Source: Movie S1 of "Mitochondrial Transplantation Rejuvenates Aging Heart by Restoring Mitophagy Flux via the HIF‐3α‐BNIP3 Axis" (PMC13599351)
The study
The authors use doxorubicin to induce a senescence-like state in mouse hearts and in cultured HL-1 cardiomyocytes, and test what giving mitochondria isolated from bone marrow mesenchymal stem cells (BMSCs) does to them.

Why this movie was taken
It accompanies the basic description of the transplantation procedure in culture. HL-1 cells were in an imaging dish and unlabelled isolated mitochondria were added to the medium. Imaging is label-free (grey levels only, no fluorescent marker), single panel. Whether these cells had received doxorubicin is not stated. Coloured arrows (green, red, yellow) were added by the authors to point out things to follow; the meaning of each colour is not given. The printed clock, read as h:min:s, runs from 00:00:00 to 01:09:02; the methods give a 5 min interval over 24 h, which may not match this clip. Many frames are repeats (about 32 distinct of 240). Scale bar 20 µm.

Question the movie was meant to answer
What happens over time between the added mitochondria and the HL-1 cells, and where in relation to the cells are the mitochondria found?

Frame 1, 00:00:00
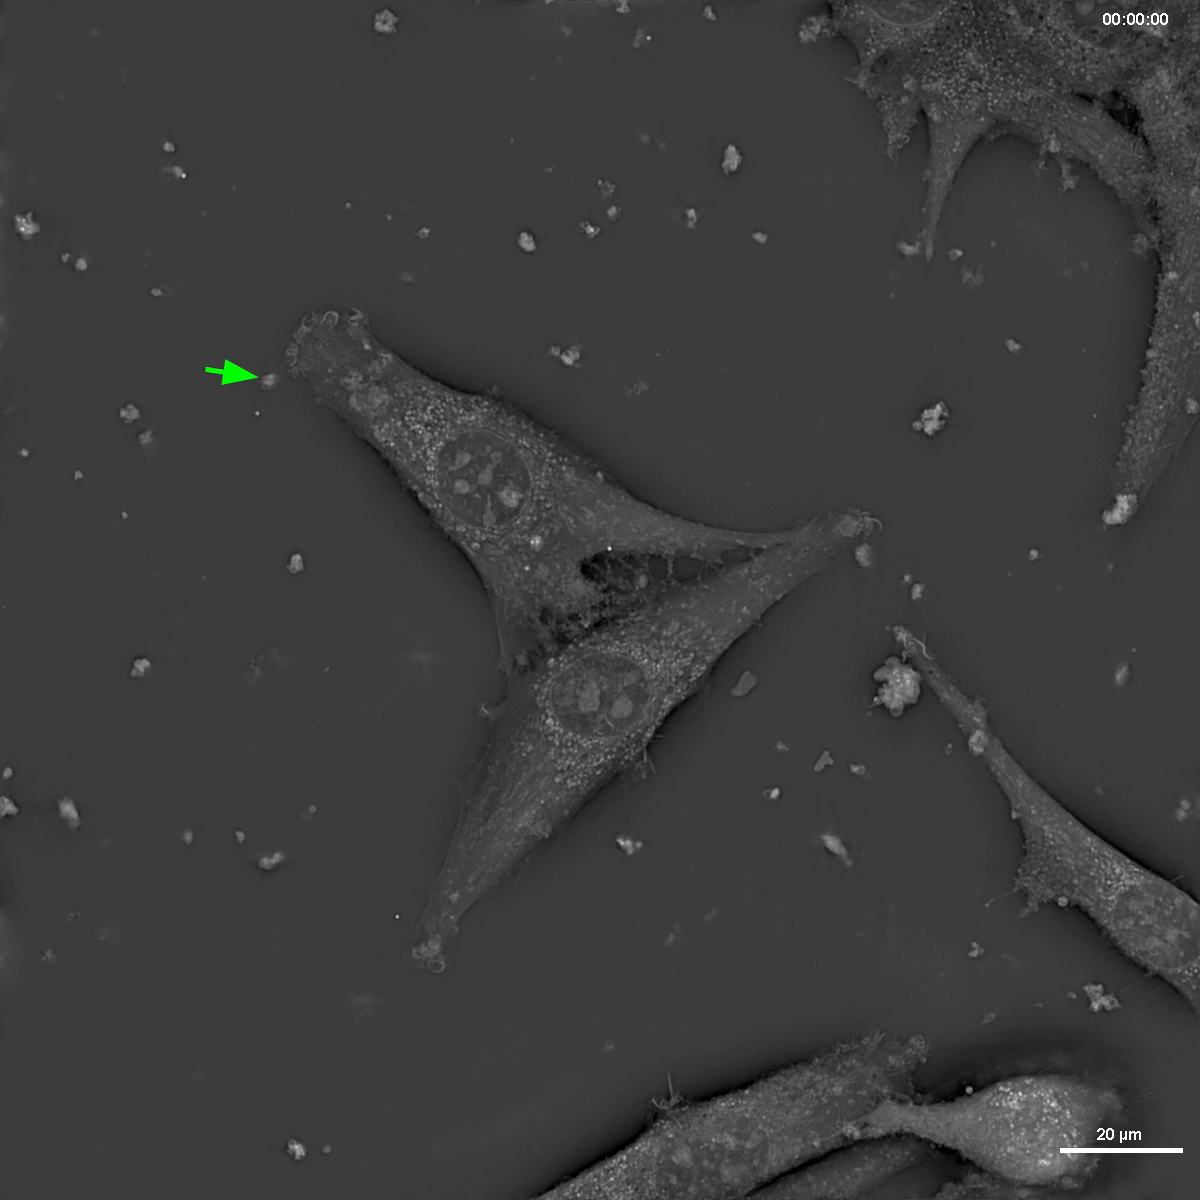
HL-1 cells, an immortalised mouse atrial cardiomyocyte line, are spread on the dish with isolated BMSC mitochondria in their medium. The experiment asks whether the cells contact, capture and internalise these organelles. Endometrial mesenchymal cells engulf added mitochondria within 1–2 h, and a macropinocytosis inhibitor suppresses this (PMC4190914); macropinocytosis means membrane ruffles folding over outside material. In cultured cardiomyocytes, blocking actin reduced uptake but that type of inhibitor did not (PMC4434813), so ruffling alone will not name the route here.

Label-free contrast, probably from refractive index, shows the cells' own anatomy. The two central cells have intact round nuclei with prominent nucleoli, surrounded by dense granules that are probably lipid droplets, lysosomes or other vesicles. Fine threads in the thinner cytoplasm are probably the cells' own mitochondria. The pair touch along one side, with thin strands bridging the gap between them. The upper cell's broad end carries curled folds, most likely actin-driven ruffles, so its membrane looks active there.

At time zero most of the candidate mitochondria lie in the cell-free space, though some particles already touch cell tips and edges. Many are irregular clumps several micrometres across, larger than a typical single isolated mitochondrion, so they are probably aggregates, and without a label some could be debris. The arrowed particle sits a few micrometres outside the ruffling edge, not yet visibly attached.

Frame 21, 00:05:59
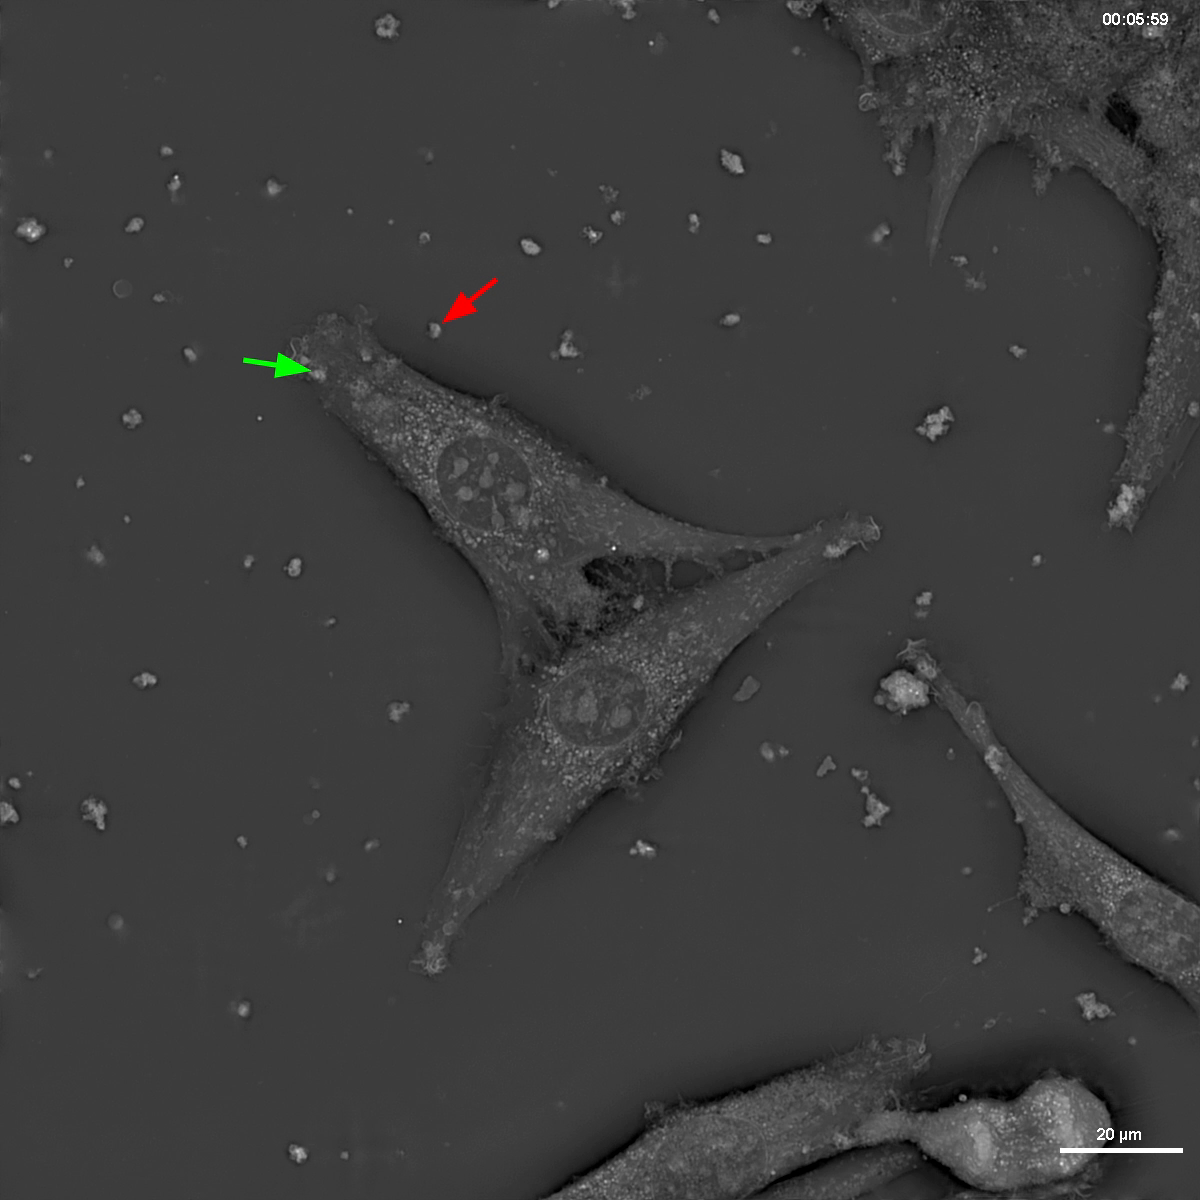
The ruffling end of the upper HL-1 cell has made contact with its first arrowed particle. By 3 min the particle had crossed the gap to the margin, and it now lies just inside the cell outline. It covered roughly 6 µm before contact but only about 2 µm in the next 3 min. Drift in the medium or a reaching ruffle could explain the approach, while the slower inward step would fit retrograde actin flow carrying bound cargo. The overlap alone cannot tell surface attachment from internalisation.

The lower cell makes an unarrowed catch at the same time, at the ruffled tip where the upper cell's tail runs alongside. A clump first seen just off this tip is at the membrane by 3 min, and by 6 min it overlies the process and has shifted almost 2 µm inward, so capture is not unique to the first site. More particles have appeared on the open substrate, probably settling; the newly arrowed one still lies off the upper cell's flank.

The rounded cell near the bottom is dividing. Two facing dense bars, most likely separating chromosomes in anaphase, stand about 12 µm apart at 3 min and 14 µm at 6 min as the cell becomes two-lobed.

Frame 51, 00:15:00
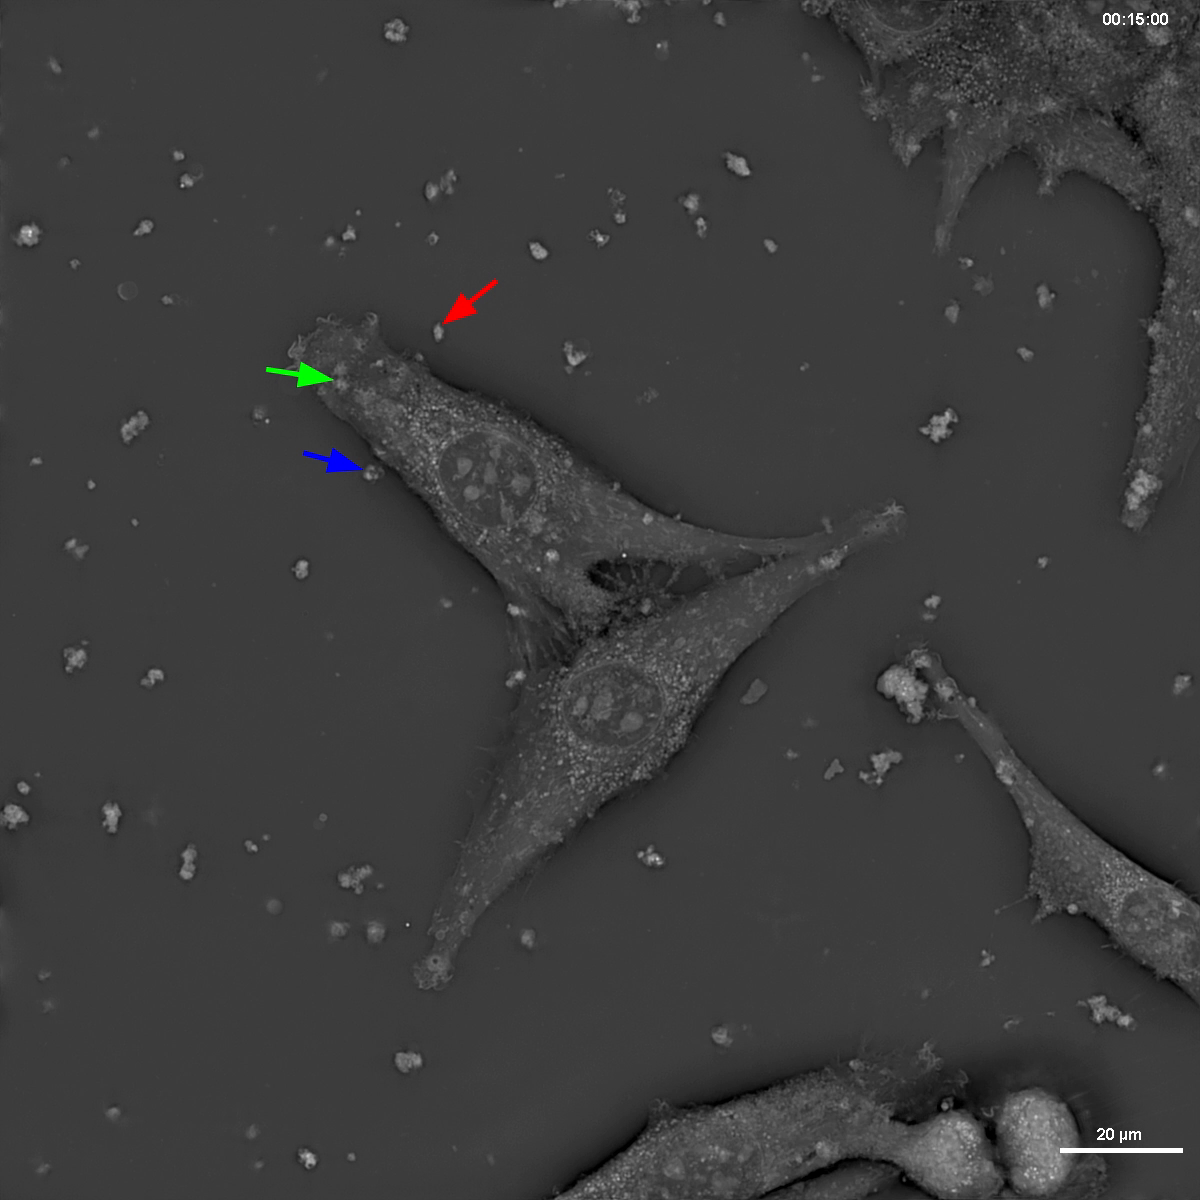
The upper HL-1 cell keeps drawing its first captured particle inward from the ruffling end, moving it about 2.5 µm toward the nucleus in 9 min relative to particles resting on the dish. The nucleus does not retreat in this time, so the cell body is not dragging the particle along. Retrograde actin flow could carry a surface-bound particle this way, as could slow transport of an engulfed one, so uptake remains unproven. The clump caught at the lower cell's far tip moves inward by a similar distance, about 2.6 µm.

Proximity alone is not enough for capture. The second arrowed particle, a few micrometres off the opposite flank, has barely moved against its settled neighbours and is probably stuck to the substrate. A newly arrowed particle, in contrast, appears beside the flank by 12 min and reaches the margin by 15 min. More particles now sit on the cell edges where the pair meet, so contact is not restricted to ruffles.

Small dark round openings appear behind the ruffles at the lower cell's pointed tip from 12 min, perhaps fluid-filled macropinosomes. The dividing cell near the bottom has separated into two rounded bodies, as expected after cytokinesis.

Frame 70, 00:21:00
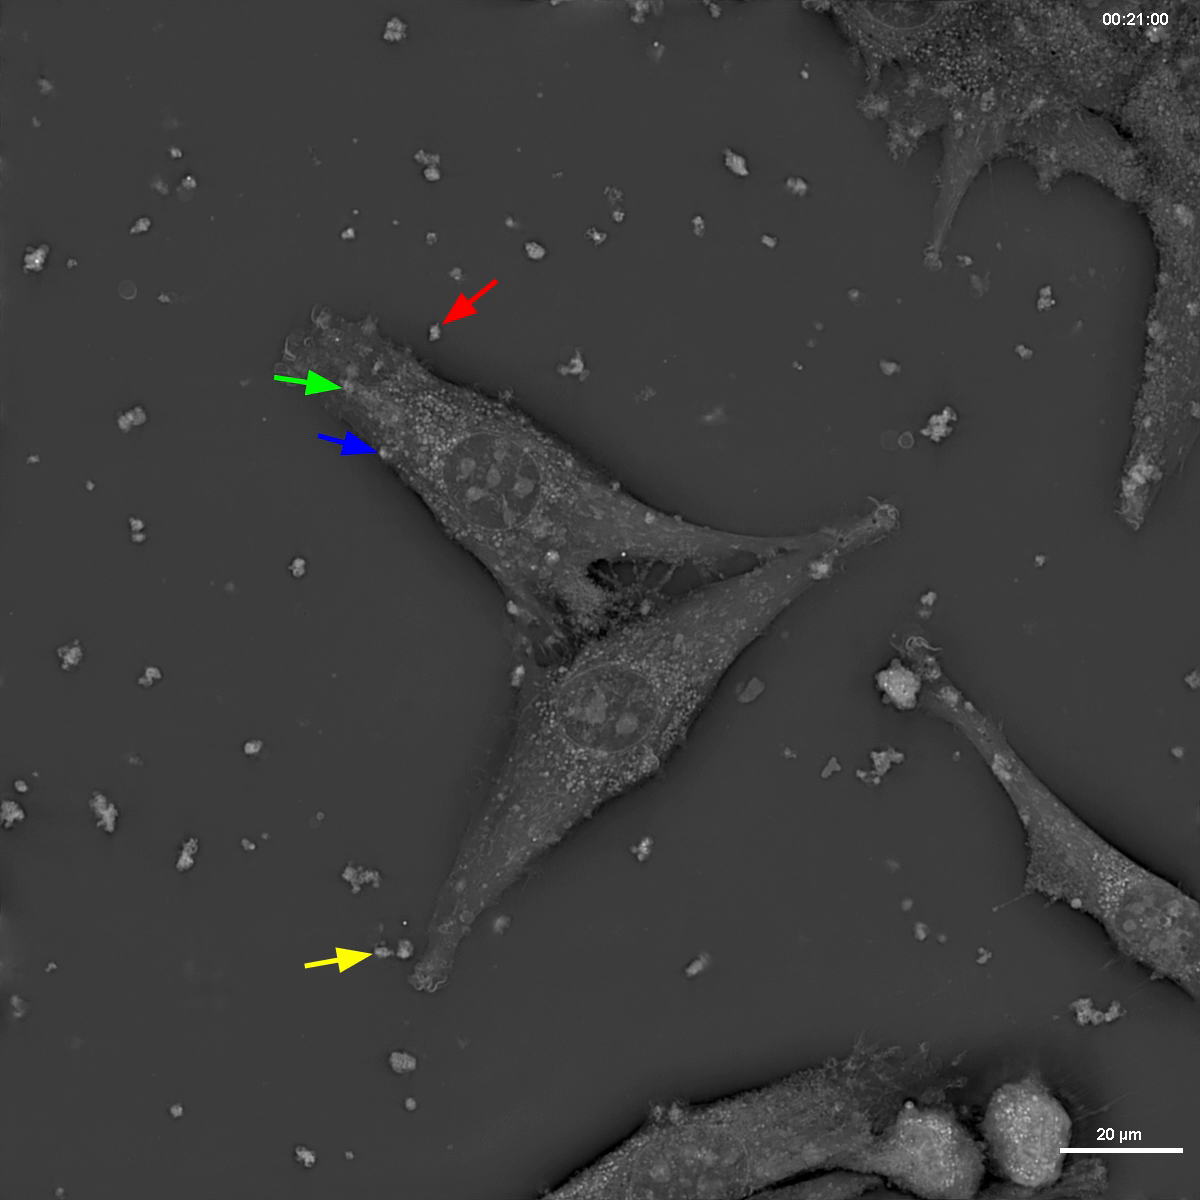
The upper HL-1 cell now holds the newer flank particle. Most of its roughly 4 µm shift, inward and along the margin toward the ruffling end, occurs in the first 3 min. It then barely moves, overlapping the cell edge, so arrival is again faster than what follows contact.

The first captured particle moves a further 1.7 µm or so inward relative to the dish while the ruffling edge reaches roughly 1 µm outward. This could be retrograde actin flow, but the nucleus shifts about 1 µm in the same direction as the particle, so much of this step may simply accompany the cell body. Uptake is still unproven, and the particle is becoming hard to tell from native granules. The particle off the opposite flank remains fixed.

Near the lower cell's pointed tip, a newly arrowed pair moves about 6 µm closer between 18 and 21 min while a neighbouring clump stays put. The pair is probably still loose in the medium, with no clear contact yet. Curled folds at this tip suggest active ruffling there too.

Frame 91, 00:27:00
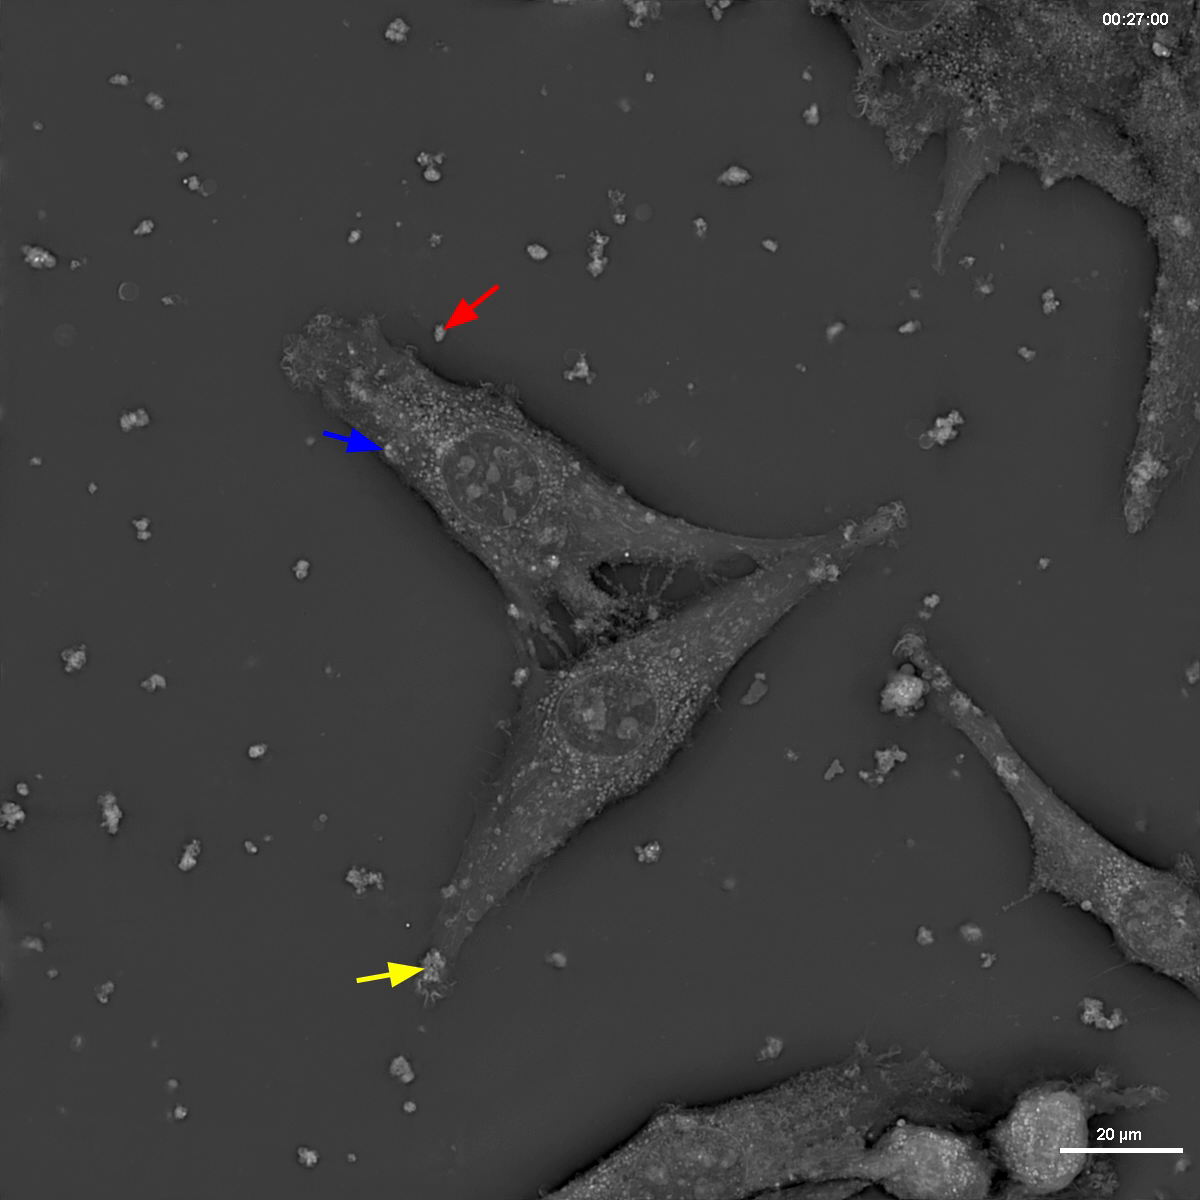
The lower HL-1 cell has now captured the arrowed pair at its pointed tip. The pair crosses the remaining few micrometres and meets the membrane by 24 min, so it was indeed still free at 21 min. By 27 min the two particles have become one lumpy cluster among curled folds, sitting about 2 µm nearer the cell body relative to the dish while the tip edge extends about 1 µm outward. This repeats the opposite motions seen at the upper cell's ruffling end. Ruffles probably hold the particles while retrograde actin flow draws them back, although folding membrane may add to the cluster. Wrapping or engulfment is possible but not resolved.

The upper cell's first captured particle loses its arrow and blends with native granules, which does not prove internalisation. The flank particle stays at the margin, creeping about 1 µm toward the ruffling end, and the one off the opposite flank remains fixed.

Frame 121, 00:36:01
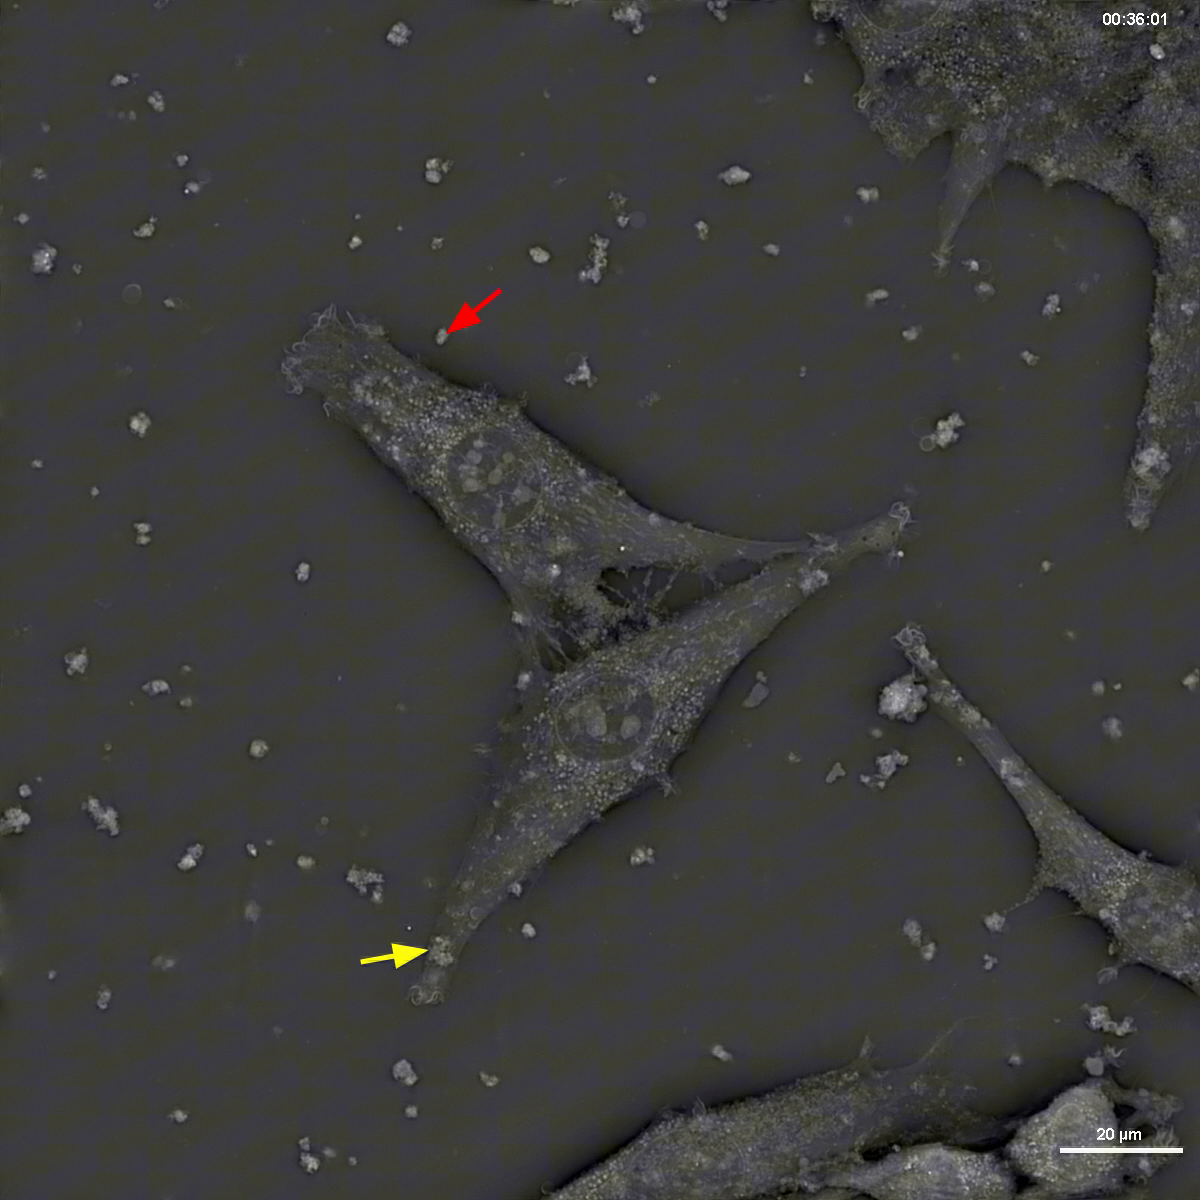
The lower HL-1 cell carries its captured cluster out of the ruffling tip and into the process behind it. The cluster moves about 3 µm toward the cell body relative to the dish, mostly by 33 min, then nearly stalls, while the tip stays in place. The inward travel therefore no longer depends on tip extension. A few tenths of a micrometre per minute would fit retrograde actin flow; slow movement of an engulfed cargo remains possible, and the cluster could still be on the surface.

The neighbouring cell's ruffled process makes a new catch. Two particles that had rested a few micrometres ahead of it since 3 min move toward it by 30 min, when a curled fold touches the nearer one. By 33 min both appear gathered at the tip, and by 36 min they overlie the process just behind the folds. The ruffle probably reached and hauled them in, so a settled particle can be lifted off the dish.

The lower cell's smooth flank also gains a particle by 33 min, while a second one stops just short. The upper cell's flank particle has lost its arrow; a bright spot at its site shifts only about 1 µm and lies inside the margin, but cannot be told surely from native granules. The particle off the opposite flank remains fixed.

